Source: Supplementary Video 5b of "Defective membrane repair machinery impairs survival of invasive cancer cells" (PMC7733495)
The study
The authors examine how the invasive human breast cancer cell line MDA-MB-231 responds to plasma membrane damage, and test the part played by annexin proteins.

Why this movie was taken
It belongs to the basic laser injury assay on cells without annexin knock-down. Cells on a glass coverslip are kept in cold D-PBS with 2 mM calcium and FM1-43 (green), a membrane-impermeable lipophilic dye that marks the plasma membrane from outside and can light up the interior only if it gets in. A 1 µm × 1 µm area of membrane is irradiated once with a pulsed 820 nm laser (about 110 mW). Single panel, confocal; images are stated to be about 1.3 s apart, and the response was followed for about 120 s after injury. Field width 90 µm; playback 5 frames per second. No clock or scale bar is visible.

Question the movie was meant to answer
After laser injury, does FM1-43 signal change in the targeted cell, where, and how does it develop over time?

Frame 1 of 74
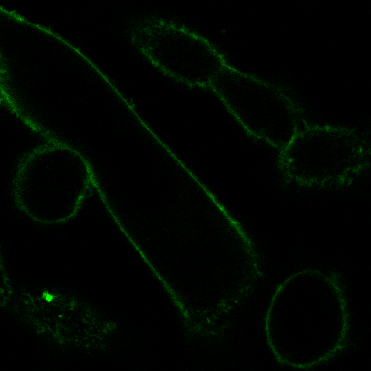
These MDA-MB-231 breast cancer cells are resting with their plasma membranes sealed. Each lipid bilayer keeps the 2 mM calcium outside away from a cytosol that normally holds around 100 nM. FM1-43 barely fluoresces in water but brightens in lipid, so here it outlines every cell as a thin rim around a dark interior: the large elongated cell, the round cell pressed against its flank, the chain of three touching cells and the isolated round cell. Dark cytoplasm, although it is full of internal membranes the dye could stain, shows that FM1-43 has not got in. The cold probably helps by slowing endocytosis.

At the blunt end of the elongated cell and across the cell near its flank, the signal is mottled, probably because the optical section grazes sloping or ruffled membrane. The latter cell's one intense spot may be folded membrane, taken-up dye or an attached fragment.

The laser will test this barrier. A hole should admit calcium and dye together, and FM1-43 would then label internal membranes near the wound. In other work, calcium entry recruits annexins to torn edges and drives resealing, which stops further dye entry. No cell yet shows injury, and the frame does not reveal the target.

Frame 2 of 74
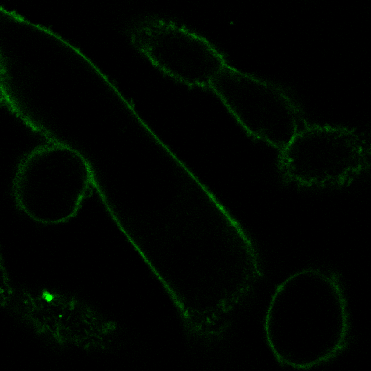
The cells remain sealed about 1.3 s later: every outlined cell keeps a dark interior inside its FM1-43 rim, and no new dye patch has appeared at any membrane, including along the three-cell chain and both flanks of the elongated cell. The slight differences in the rims are no larger than scan-to-scan noise, probably with a little ruffling of the surface.

This steadiness gives the baseline for the assay. FM1-43 exchanges between water and the outer leaflet but, being doubly charged, does not readily cross the bilayer, so with intact membranes the staining should hold level, as it does here. The intense spot on the mottled cell is also unchanged, which argues against it being a fresh, growing wound, since a leak would be expected to spread dye onto neighbouring internal membranes. Either the laser has not yet fired, or any damage is still too small to detect.

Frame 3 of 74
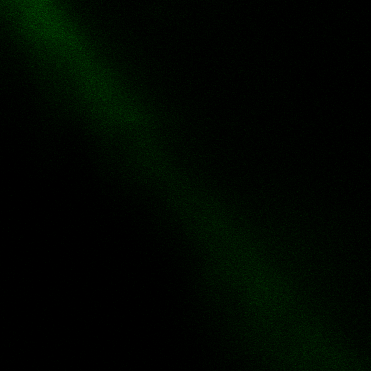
The laser is probably striking the membrane in this interval, but the frame cannot yet show how the cell responds. Every FM1-43 rim disappears at once and is replaced by one broad, faint diagonal band. Cells could not all lose their membranes or shed their dye together in about 1.3 s, so this is most likely the scanner zoomed onto a patch around the target. The band looks too wide for a 1 µm field: if it is the same rim seen before, the patch is roughly 5-7 µm across, a stretch of membrane with the 1 µm irradiation square somewhere inside it.

The band's slant, with faint haze on one side and dark medium on the other, resembles the long flank of the elongated cell nearest its round neighbour, making that cell a plausible target.

Partway through the scan the band loses about a third of its brightness from one line to the next. A step that sharp marks a moment rather than a place, so it could be the pulse arriving and bleaching dye or disturbing the bilayer, or only a change in the scan.

Intense near-infrared pulses can tear a bilayer by multiphoton absorption and local plasma formation or heating, and FM1-43 in the membrane may add to the absorption. Calcium and dye would enter immediately through a hole, but neither hole nor entry is resolved here.

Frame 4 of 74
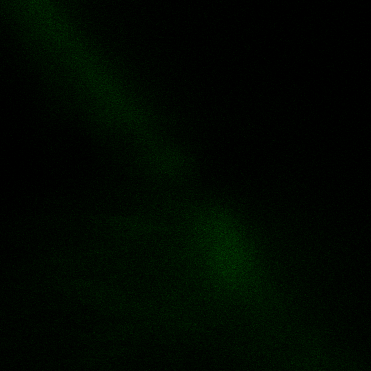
The targeted membrane now appears to be giving way. The single band is interrupted near its middle by a gap of roughly 0.7-0.8 µm, close to the size of the irradiation square. The stretch just beyond the gap is brighter and displaced, and a streaky haze has spread over one flank of the band. If the enlarged view keeps the orientation of the field, that flank is the medium outside the elongated cell, while the cytosolic side has brightened only slightly. Noise or bleaching would not light up one side so much more than the other.

The first visible sign would then be material leaving the wound: dye-stained membrane fragments or small vesicles thrown out by the pulse, or membrane bulging outward. Dye may be entering too, but little has reached lipid inside. The brighter stretch could be torn membrane curling or folding, or dye reaching newly exposed lipid.

The haze and the gap both begin about halfway through this scan, so the rupture may have opened during it, making the gap partly a boundary in time. Calcium should enter by the same hole, but nothing here reports it. Returning to the full field should show which cell is hit.

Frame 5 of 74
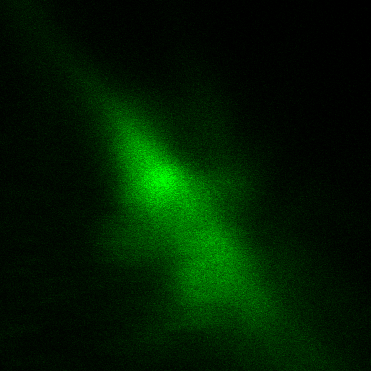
The injured membrane is now collecting FM1-43 quickly at the wound itself. The brightest focus lies beside the site of the earlier gap, and signal runs from there along the membrane line while the far ends stay faint. Scan noise or a uniform rise in detection would not favour the middle so strongly, so this is probably dye entering through the breach and brightening in newly exposed lipid: the inner leaflet, rich in anionic lipid, and internal membranes just beneath. Torn membrane folding or piling up could add to it, and laser-altered material that fluoresces by itself cannot be excluded.

The filled gap does not show resealing, because dye-loaded lipid could mask an open hole.

Lobes now reach to both sides of the membrane. The stronger patches lie on the presumed outer side, where the haze was already spreading, and fit membrane bulging or being shed outward. The weaker one on the presumed cytosolic side is the first hint of dye reaching internal membranes. This still appears to be the enlarged view, so the injured cell is not yet confirmed.

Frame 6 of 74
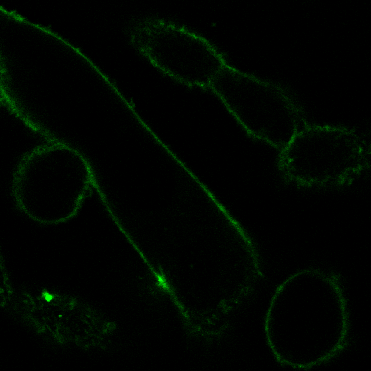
The elongated cell is the one wounded, on its flank near the blunt end, and FM1-43 is gathering there. With the full field back, a bright focus about 3 µm long sits on a rim that was thin and even before, so it extends beyond the 1 µm target. A short streak points into the cytosol. The dye has probably passed through the tear and brightened in the inner leaflet and nearby internal membranes, which trap it and slow its spread; folded membrane may contribute. The rest of this cell's interior is still dark, and the neighbours look as they did before the pulse, so the damage looks local to one cell.

Outside the wound, a faint diffuse glow has appeared in medium that was empty before injury. It agrees with the outward haze of the enlarged view and is probably dye-stained lipid or vesicles too small to resolve, released from the wound; blur from the bright focus could add to the part closest to it.

Calcium has probably entered too and could be recruiting annexins, but neither is labelled. Whether the hole has closed depends on whether dye keeps spreading.

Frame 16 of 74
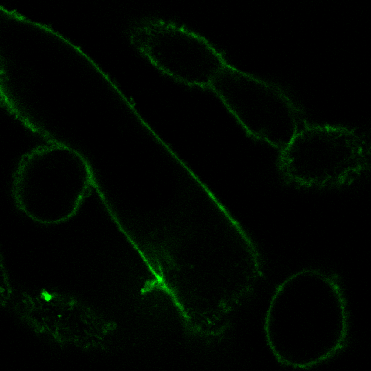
Over about 13 s the wounded cell both takes in more FM1-43 and pushes dye-rich material out through or beside the injury. A fan of haze and short streaks grows from the wound to about 10 µm into the cytosol, with a weak front a few micrometres further on, probably internal membranes such as ER brightening as dye reaches them. This suggests the hole stayed open for at least part of the interval, although dye already inside could also spread. Most of the interior remains dark, so entry is still limited.

Outside, a small swelling appears midway through the interval, then lengthens within about 5 s into an irregular projection about 6 µm long with a bright tip. It could be damaged plasma membrane gathering for shedding, as calcium-triggered repair does in other cells, or internal membranes extruded through the hole. Around it the diffuse glow in the medium grows and spreads to more than 10 µm from the wound. Blur would not spread so far, so the wound is probably releasing fine lipid or vesicles even though the projection itself stays attached.

The flank toward the blunt end has also brightened and thickened, consistent with dye reaching the inner leaflet or membrane folding. The other cells show little change.

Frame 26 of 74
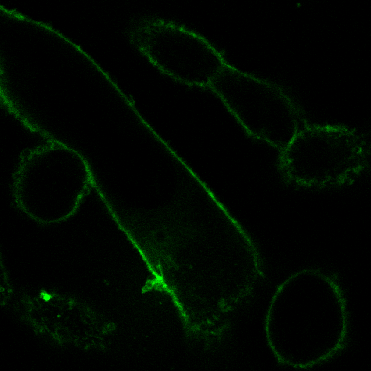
FM1-43 is still entering and spreading through the wounded cell about 30 s after injury, while the material outside the wound has stopped lengthening and is rearranging. The haze has grown to a weak gradient reaching about 16 µm into the cytosol, strongest near the wound, and the added interior signal has roughly doubled since the last frame. This fits dye moving out from a point source and being held up by ER and other membranes. It stops at a broad, rounded dark area in the mid-cell, probably the nucleus, which has little lipid inside. A dark spot about 2-3 µm across is probably a vacuole or another organelle the dye has not entered. Dye already inside can redistribute, but that alone would not double the total, so the hole is probably still leaking.

The projection stays about 6 µm long but broadens into small loops with dim centres. It now looks more like a cluster of blebs or vesicles than a solid plug, though folded membrane is possible. It remains attached, and the glow around it holds steady. The flank on the other side of the wound has brightened too, probably as dye reaches its inner leaflet.

Two other cells are not inert. The round neighbour now carries small loops on its outer surface, probably blebs, and one end cell of the three-cell chain is brightening slowly inside although the laser did not target it.

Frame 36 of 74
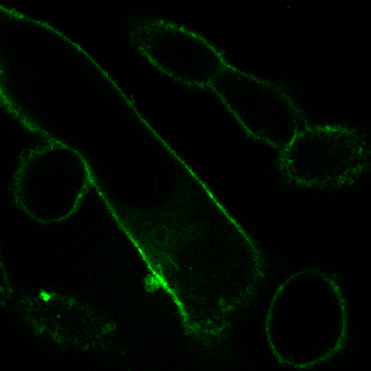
About 43 s after injury, the damaged membrane outside the wound is rounding up, while FM1-43 keeps loading the internal membranes at an undiminished pace. The jagged, pointed projection shortens from about 6 to under 5 µm and becomes a compact cluster with bright outlines around dimmer centres. Its area hardly changes, so this is a change of shape rather than a loss. It strengthens the bleb or vesicle reading: loose, folded membrane is probably relaxing or sealing into closed, rounded compartments. The diffuse glow outside fades by about half, so release of fine material has probably slowed and what was released is dispersing.

The cytosolic haze brightens by about half beside the dark mid-cell region, sharpening its smooth edge, and reaches further toward the opposite flank. The faint line within that region becomes clearer. This supports its being the nucleus, the line probably being a fold of nuclear envelope, which is continuous with ER and could pass dye along. The haze favours the nuclear side over the blunt end, perhaps because ER is denser there. Steady gain points to continued entry more than to redistribution, so nothing yet suggests closure.

The isolated cell and most other neighbours stay dark inside, but the end cell of the chain goes on brightening slowly, probably by its own uptake.

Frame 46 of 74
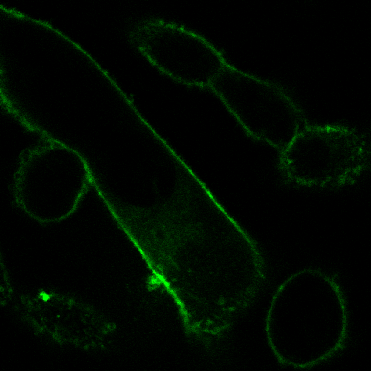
About 56 s after injury, FM1-43 is still loading the wounded cell as fast as before. The signal added to the interior grows by about a third in this interval, at the same rate as in the previous two, so there is no sign yet that the hole has closed. What levels off is the zone right beside the wound, where nearby membranes are probably becoming saturated; the gain is now largest further away, beside the presumed nucleus and toward the opposite flank. The short streaks beside the wound lose contrast as the surrounding cytosol brightens. Redistribution of dye already inside can move the front but not raise the total so steadily.

A faint rounded patch begins to show inside the presumed nucleus, next to the fold of envelope. It could be a nucleolus starting to take up dye that has crossed nuclear pores, though it is barely above background.

Outside, the rounded cluster shrinks to a little over 4 µm and becomes lobed and irregular. Its compartments may be collapsing, being drawn back or losing small pieces, or moving out of the optical section, which weakens my earlier view that they were settling into stable, closed vesicles. No clear fragment separates. The isolated cell stays dark, while the end cell of the chain continues its slow rise.

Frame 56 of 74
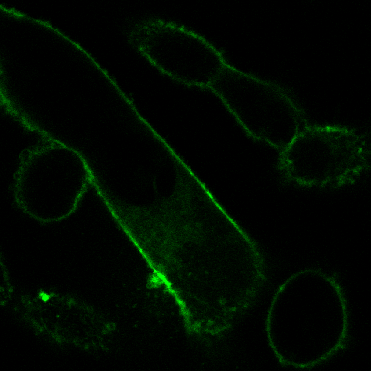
The wounded cell keeps gaining FM1-43, and may now be shedding membrane. By about 69 s after injury the signal added to the interior is about a fifth higher than in the last frame, with only slight slowing. The zone beside the wound is level, but the nuclear side, the far flank and the blunt half all brighten, so the level zone is local saturation rather than closure. Faint dye also appears in the cytoplasm on the other side of the presumed nucleus, along both flanks: it is passing around the nucleus. The rounded patch inside the nucleus brightens too, more than the nucleoplasm around it, which fits a nucleolus binding dye. The envelope fold now sets off a smaller, smooth-edged dark lobe.

Outside the wound, the attached cluster stays about 4 µm across with small loops and loses a little area. Faint dye-positive specks scatter through the medium beside it, becoming more frequent during the interval and changing position from scan to scan, while empty medium far from the wound shows none. They are probably small vesicles or membrane fragments released from the wound, the first resolved particles after the diffuse glow. None is clearly seen detaching, however, so drifting debris remains possible. The chain's end cell also continues to brighten slowly.

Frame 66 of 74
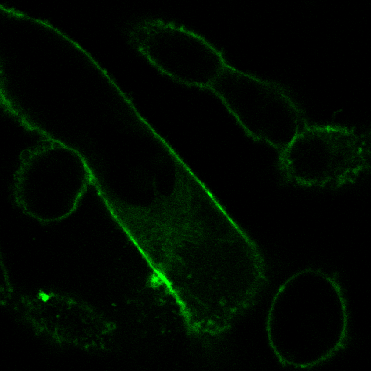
The wounded cell is still not at a steady state: FM1-43 goes on accumulating about 82 s after injury, somewhat more slowly. The signal added to the interior rises by about 15% over this interval. The zone beside the wound stays level, but the cytosol beside the nucleus and toward the opposite flank keeps brightening, the blunt half rises slightly, and dye in the cytoplasm beyond the nucleus becomes plain along both flanks. Inside the nucleus the rounded patch, probably a nucleolus, stands out more clearly from dark nucleoplasm. Dye that reaches this far is no longer held near the wound. A sealed cell should stop gaining, so the hole has most likely not closed completely, although slow uptake by another route could add to the gain: the unwounded end cell of the chain is also brightening.

The haze shows fine streaks and mottling, perhaps ER strands, but they are close to noise.

Outside, the attached cluster is slightly more compact at under 4 µm and persists. Dye-positive specks are now regularly present in the medium nearby, changing place between scans as freely drifting particles would. This fits released vesicles, but none is clearly seen leaving the cluster. The isolated cell's interior remains dark.

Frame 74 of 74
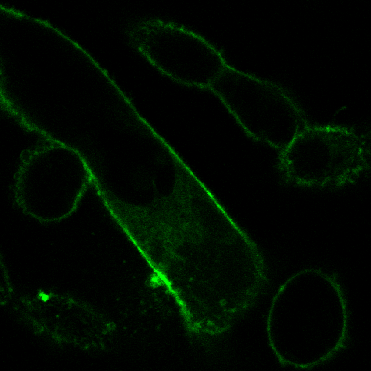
The wounded cell ends the movie still taking on FM1-43 about 92 s after injury. The signal added to its interior rises another 13% in these last 10 s, at least as fast as in the interval before. Dye now reaches well past the nucleus along both flanks, fading out before the far end of the cell, and the rounded body inside the nucleus, probably a nucleolus, keeps brightening. Only the zone beside the wound is level. Steady rims and dark medium elsewhere show that detection did not drift upward, and the shrinking cluster outside has lost far too little signal to supply the gain.

This best fits a wound that is still leaking or only narrowed. In related laser tests on muscle cells, repaired cells reached a plateau after roughly 70-90 s, strong continuous gain was read as failure, and weak continuous gain as undetermined [PMC7409186]. This cell, whose dye load is moderate and growing, gives no plateau to support resealing. Its survival is not tested.

The membrane cluster stays attached at under 4 µm while specks drift beside it, so outward bulging and probable release of fragments have not been enough to stop entry. The chain's end cell has also loaded dye without being targeted, so a small part of the gain could be ordinary uptake. Annexins and calcium are unlabelled.

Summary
A cell survives a membrane tear only if it reseals before too much calcium enters and cytosol leaks out. FM1-43 reports the breach because it brightens in lipid but crosses intact membrane poorly. At first the wounded cell's interior was dark. At about 2.6 s the view zoomed onto roughly 7 µm of one flank of the elongated cell, where the membrane line broke over less than 1 µm, haze spread into the medium, and the wound then brightened. About 4 s after injury a bright focus marked the flank. By 17 s dye had fanned about 10-13 µm into the cytosol, a projection about 6 µm long had formed outside, and a diffuse glow of probably fine lipid or vesicles surrounded it. The haze reached the presumed nucleus, about 16 µm away, by 30 s. The projection rounded into a cluster by 43 s and shrank to under 4 µm. From about 56 s to the end, 92 s after injury, dye kept accumulating: it passed around the nucleus and stained a body inside it, probably a nucleolus. Discrete specks became common in the medium from about 60 s, possibly shed vesicles.

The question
FM1-43 signal does change in the targeted cell. It rises first at the wound (frames 4-6), then spreads as a graded haze whose total climbs almost steadily from frame 16 to frame 74. Between frames 46 and 74 the interior signal grew by about 40%. Only the zone beside the wound levelled off, probably because membranes there were saturated. The medium and the isolated cell's rim stayed steady, so this is not a change in detection.

There is therefore no plateau to show resealing, and the wound most likely went on leaking. The legend describes 5a as a cell that reseals and 5b as one that does not; a steady rise fits 5b. The comparison has a complication: the cell in the companion file loads far more dye, but its rate falls to about a quarter, partly because its image saturates. The movie stops short of the stated 120 s, and a late closure could be missed. Annexins and calcium are unlabelled, so their roles are untested.

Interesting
First, one unwounded cell at the end of the chain brightens about 3.5-fold in its cytosol while its nucleus stays dark and its outline does not move. The isolated cell and the other chain cells hardly change. It may have been leaky already, or be taking up dye by endocytosis or channels; a small focus shift is possible. The rise is clear, its cause unknown. It warns that slow dye gain alone does not prove an open hole. Unwounded controls and a second impermeable dye added late would separate these.

Second, the wound releases material in two phases: a diffuse glow within seconds, fading by about 40 s, then discrete specks from about 60 s, while the main cluster stays attached. The first may be ejection by the pulse and the second active shedding. In other breast cancer cells, ESCRT-III-linked shedding typically took 2-15 min [PMC6491720], so this movie may end too early to see the cluster go. The two phases are clear, their causes uncertain. Labelled ESCRT-III with fast volumetric imaging would test it.

Third, the round cell against the wounded flank grows small loops on its outer side, visible by about 17-30 s and lasting to the end. Wound-released ATP might trigger blebbing, or cold and time alone might. The loops are clear, the link weak. Apyrase and unwounded controls would test it.

